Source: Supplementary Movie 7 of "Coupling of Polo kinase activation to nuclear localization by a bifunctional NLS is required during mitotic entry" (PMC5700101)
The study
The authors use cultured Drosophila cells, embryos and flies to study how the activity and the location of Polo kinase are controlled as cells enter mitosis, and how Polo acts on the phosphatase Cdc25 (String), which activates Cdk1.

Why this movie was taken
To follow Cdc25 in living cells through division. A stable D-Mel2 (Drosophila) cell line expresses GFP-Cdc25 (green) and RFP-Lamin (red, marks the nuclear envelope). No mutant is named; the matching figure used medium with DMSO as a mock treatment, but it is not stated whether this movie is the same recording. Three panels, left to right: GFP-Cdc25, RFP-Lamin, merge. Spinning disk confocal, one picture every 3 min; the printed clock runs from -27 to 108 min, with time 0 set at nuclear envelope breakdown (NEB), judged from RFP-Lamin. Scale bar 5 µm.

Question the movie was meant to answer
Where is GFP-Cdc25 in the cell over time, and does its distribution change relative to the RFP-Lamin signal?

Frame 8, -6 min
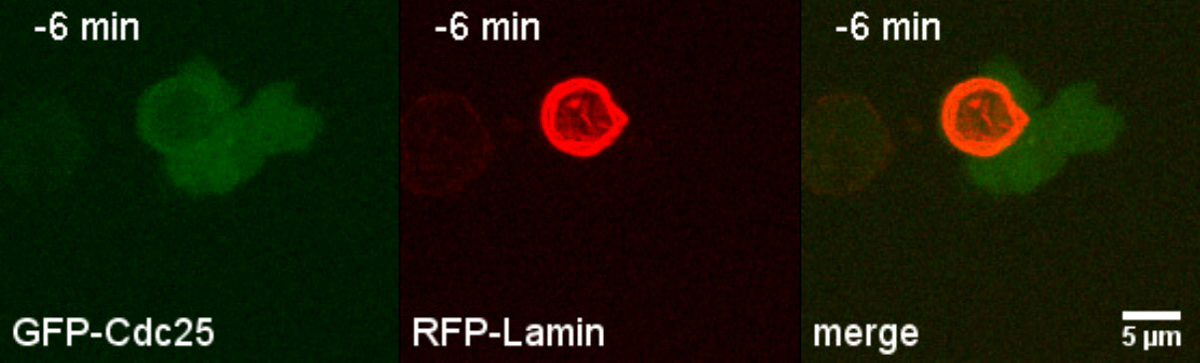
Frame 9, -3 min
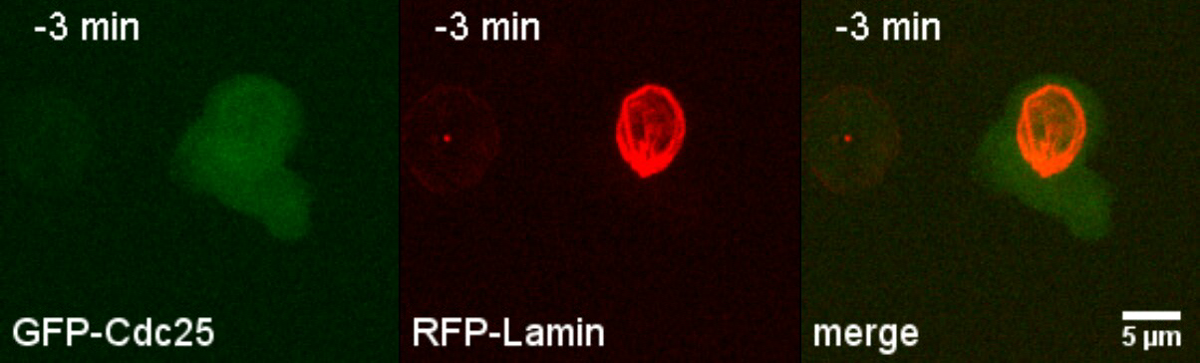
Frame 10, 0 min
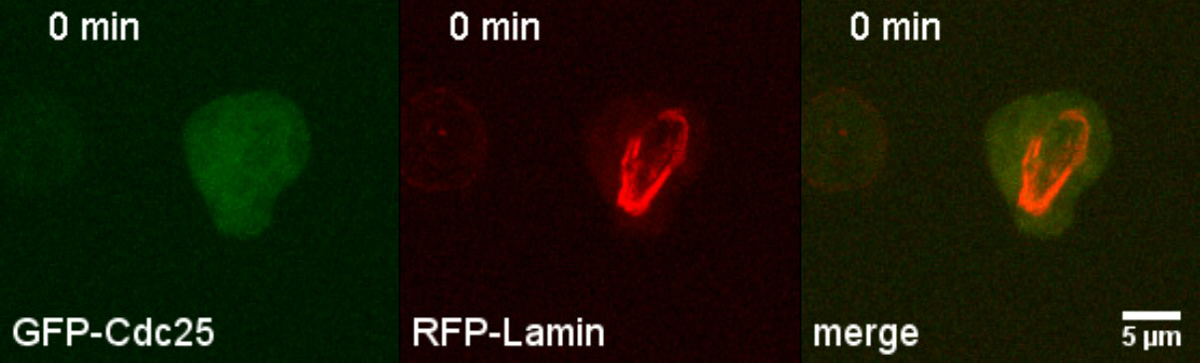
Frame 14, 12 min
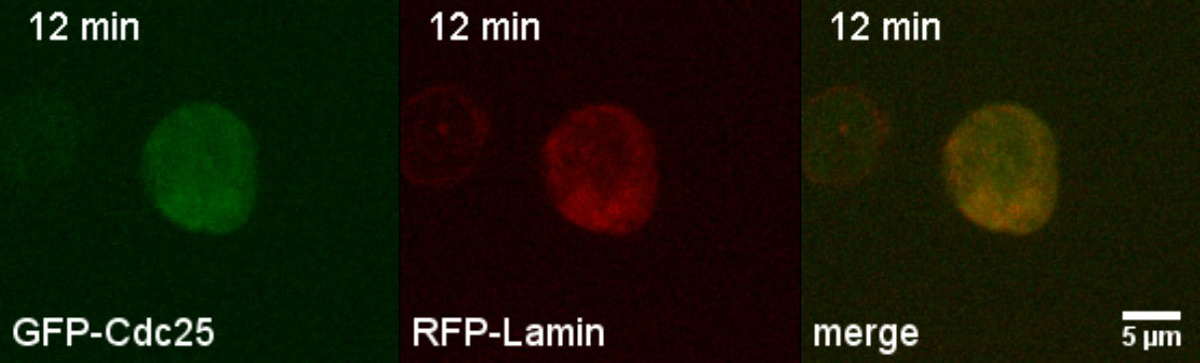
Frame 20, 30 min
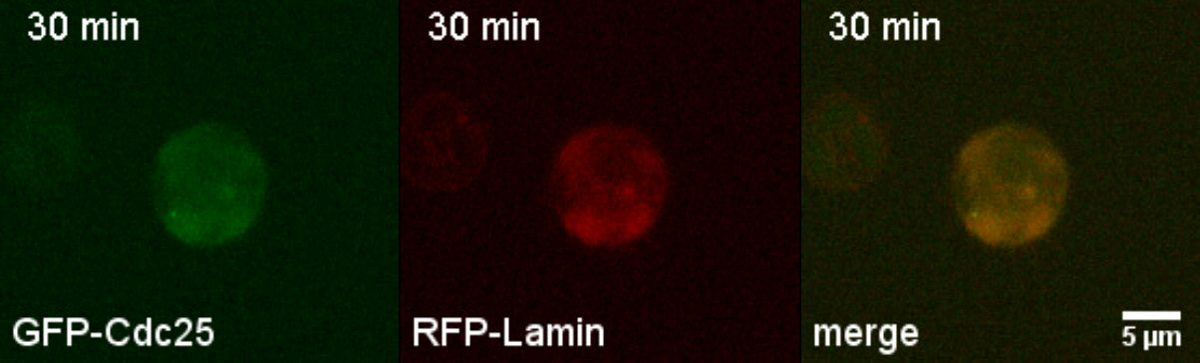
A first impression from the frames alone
Released lamin stays out of the opened nuclear space more strongly than Cdc25 does. Frames: from 0 to 6 min RFP-Lamin haze brightens in the surrounding cell body while the space between the rim fragments stays lamin-poor, although GFP-Cdc25 is almost even across it. The same centre remains relatively lamin-poor up to about 27 min. Established: Drosophila B-type lamin can carry a lipid anchor, and membranes surround the spindle in S2 cells. Inference: much of the lamin 'haze' may ride on membranes excluded from the spindle region, while Cdc25 is soluble and passes through. This would qualify the notes' reading of released lamin as freely soluble subunits.

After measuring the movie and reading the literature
Released lamin avoids the spindle region in one cell
In one filmed fly cell, the nuclear-envelope protein lamin, once released, was scarcer in the middle of the dividing cell than Cdc25 was; a fixed cell in the same paper also shows lamin missing from the spindle area, but most other filmed cells do not.

What is missing comes first. No ER marker, neutral red protein, FRAP or lipid-site mutant exists here, so why lamin avoids the spindle is untested, and the two-protein comparison rests on 1 of 1 cell.

When a fly cell enters mitosis its lamina breaks up and lamin spreads through the cell. In Movie 7 it does not spread evenly. From 3 to 27 min after breakdown the opened nuclear space, later the spindle zone, holds 0.51-0.79 of the upper-periphery RFP-Lamin level but 0.75-1.02 of the GFP-Cdc25 level. With the core chosen from green alone, the red/green ratio is 0.64-0.80 of that elsewhere, and 0.70-0.89 after subtracting green haze. Channel shifts do not remove it, and the cell edge falls off alike in both colours.

The first reader overstated part of it. At 0 min the bright lamina covers the core and the test fails. Cdc25 is nearly even only at 3-6 min; later it dips in the same place and tracks lamin (r up to 0.91). The difference is one of degree.

Other cells mostly speak against generality. In 0 of 3 further movies is lamin lower inside; it is higher up to 6 min, though those nuclei began filled with lamin. Of 12 late RFP-Lamin stills judged by eye, none shows a clear broad lamin-poor centre. But of 2 control cells stained for lamin B, one in metaphase shows lamin missing from the whole spindle area (Supplementary Fig. 6g) and one is nearly even (6f). So lamin exclusion is not unique to this cell, and is already pictured in the paper, though not described.

Membrane association is plausible. ER stacks surround S2 spindles, mitochondria are mostly kept out, and lamin speckles persist; B-type lamin stays on the spindle envelope in male meiosis; farnesylation helps lamin reach the envelope. Against it, mitotic lamin Dm is described as soluble, and a bulky soluble oligomer hindered by chromosomes and crowding would look the same. Slow mixing may explain the first minutes.

The paper uses lamin to time breakdown; Fig. 4a appears to show this cell, unremarked. The nearest paper, PMC6003134, already describes dispersed lamin and a membrane-encased spindle in S2 cells. What remains new is a ratio of two live proteins in one cell. A cheap next step is to measure control cells expressing both proteins, at 15-27 min, in the authors' existing recordings.

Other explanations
1. Soluble but bulky or elongated lamin oligomers, hindered by chromosomes and crowding more than Cdc25 (about 25%). For: both channels dip together, slope above 1; lamin soluble in mitosis. Against: nothing here measures diffusion; not excluded.

2. Starting-side memory: lamin stays where it was released because the dying envelope mixes slowly (about 12%). For: lamin that starts inside leaves only gradually; inside/outside is 5.8, 1.7, 1.4 (Movie 3), 2.4, 2.0, 1.7 (Movie 4), 8.1, 4.2, 3.0 (Movie 5) at 0, 3, 6 min. Against: no steady recovery in Movie 7 over 24 min. It may explain the first minutes.

3. Chromosomes and spindle exclude both proteins equally and green haze flattens Cdc25 (about 13%). For: GFP dips; haze subtraction shrinks the gap. Against: 0.70-0.89 remains. A haze larger than the neighbour's cannot be ruled out.

4. Gamma, blur or misregistration (about 5%). Against: edge profiles and shift tests.

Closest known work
Nearest: PMC6003134 (opened). S2 cells, EM plus fixed lamin Dm0 staining. Same: after lamina breakdown, lamin patches disperse in the cytoplasm, speckles persist to telophase, and membranes surround the spindle with mitochondria mostly kept out. It cites earlier work that tubulin, Megator and Mad-2 stay in the nuclear space about 10 min. Differs: no live lamin and, in the passages read, no centre/periphery comparison with another protein. Left as new: only the live, two-protein ratio, in one cell.

PMC5004606 (opened): in male meiosis I B-type Lam stays along the ER-rich spindle envelope while LamC disperses. Differs: meiosis, a retained rim and not a haze.

PMC3290585 (opened): lamin Dm becomes soluble in mitosis; farnesylation affects targeting and mobility. Differs: no spindle-region measurement in the passages read.

PMC11379398 (opened): same D-Mel system with tagged lamin, quantified at reassembly in the passages read.

Schweizer and colleagues on an organelle-exclusion envelope is remembered, not read; not found in the collection.

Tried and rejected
- Inner/outer shells alone: contaminated by lamina fragments and the bright cell bottom; replaced by discs and local ratios.
- Gamma, blur and misregistration as whole cause: rejected.
- Green haze at the neighbour's level as whole cause: shrinks but does not remove the effect.
- Movie 8 as a second Cdc25 case: at 3-9 min the lowest green disc falls away from the former nucleus, so no ratio is drawn.
- Background noise figure in a check included the scale bar; not used.
- My earlier idea that only rim-only cells show the deficit: 1 live cell, so kept only as a suggestion.

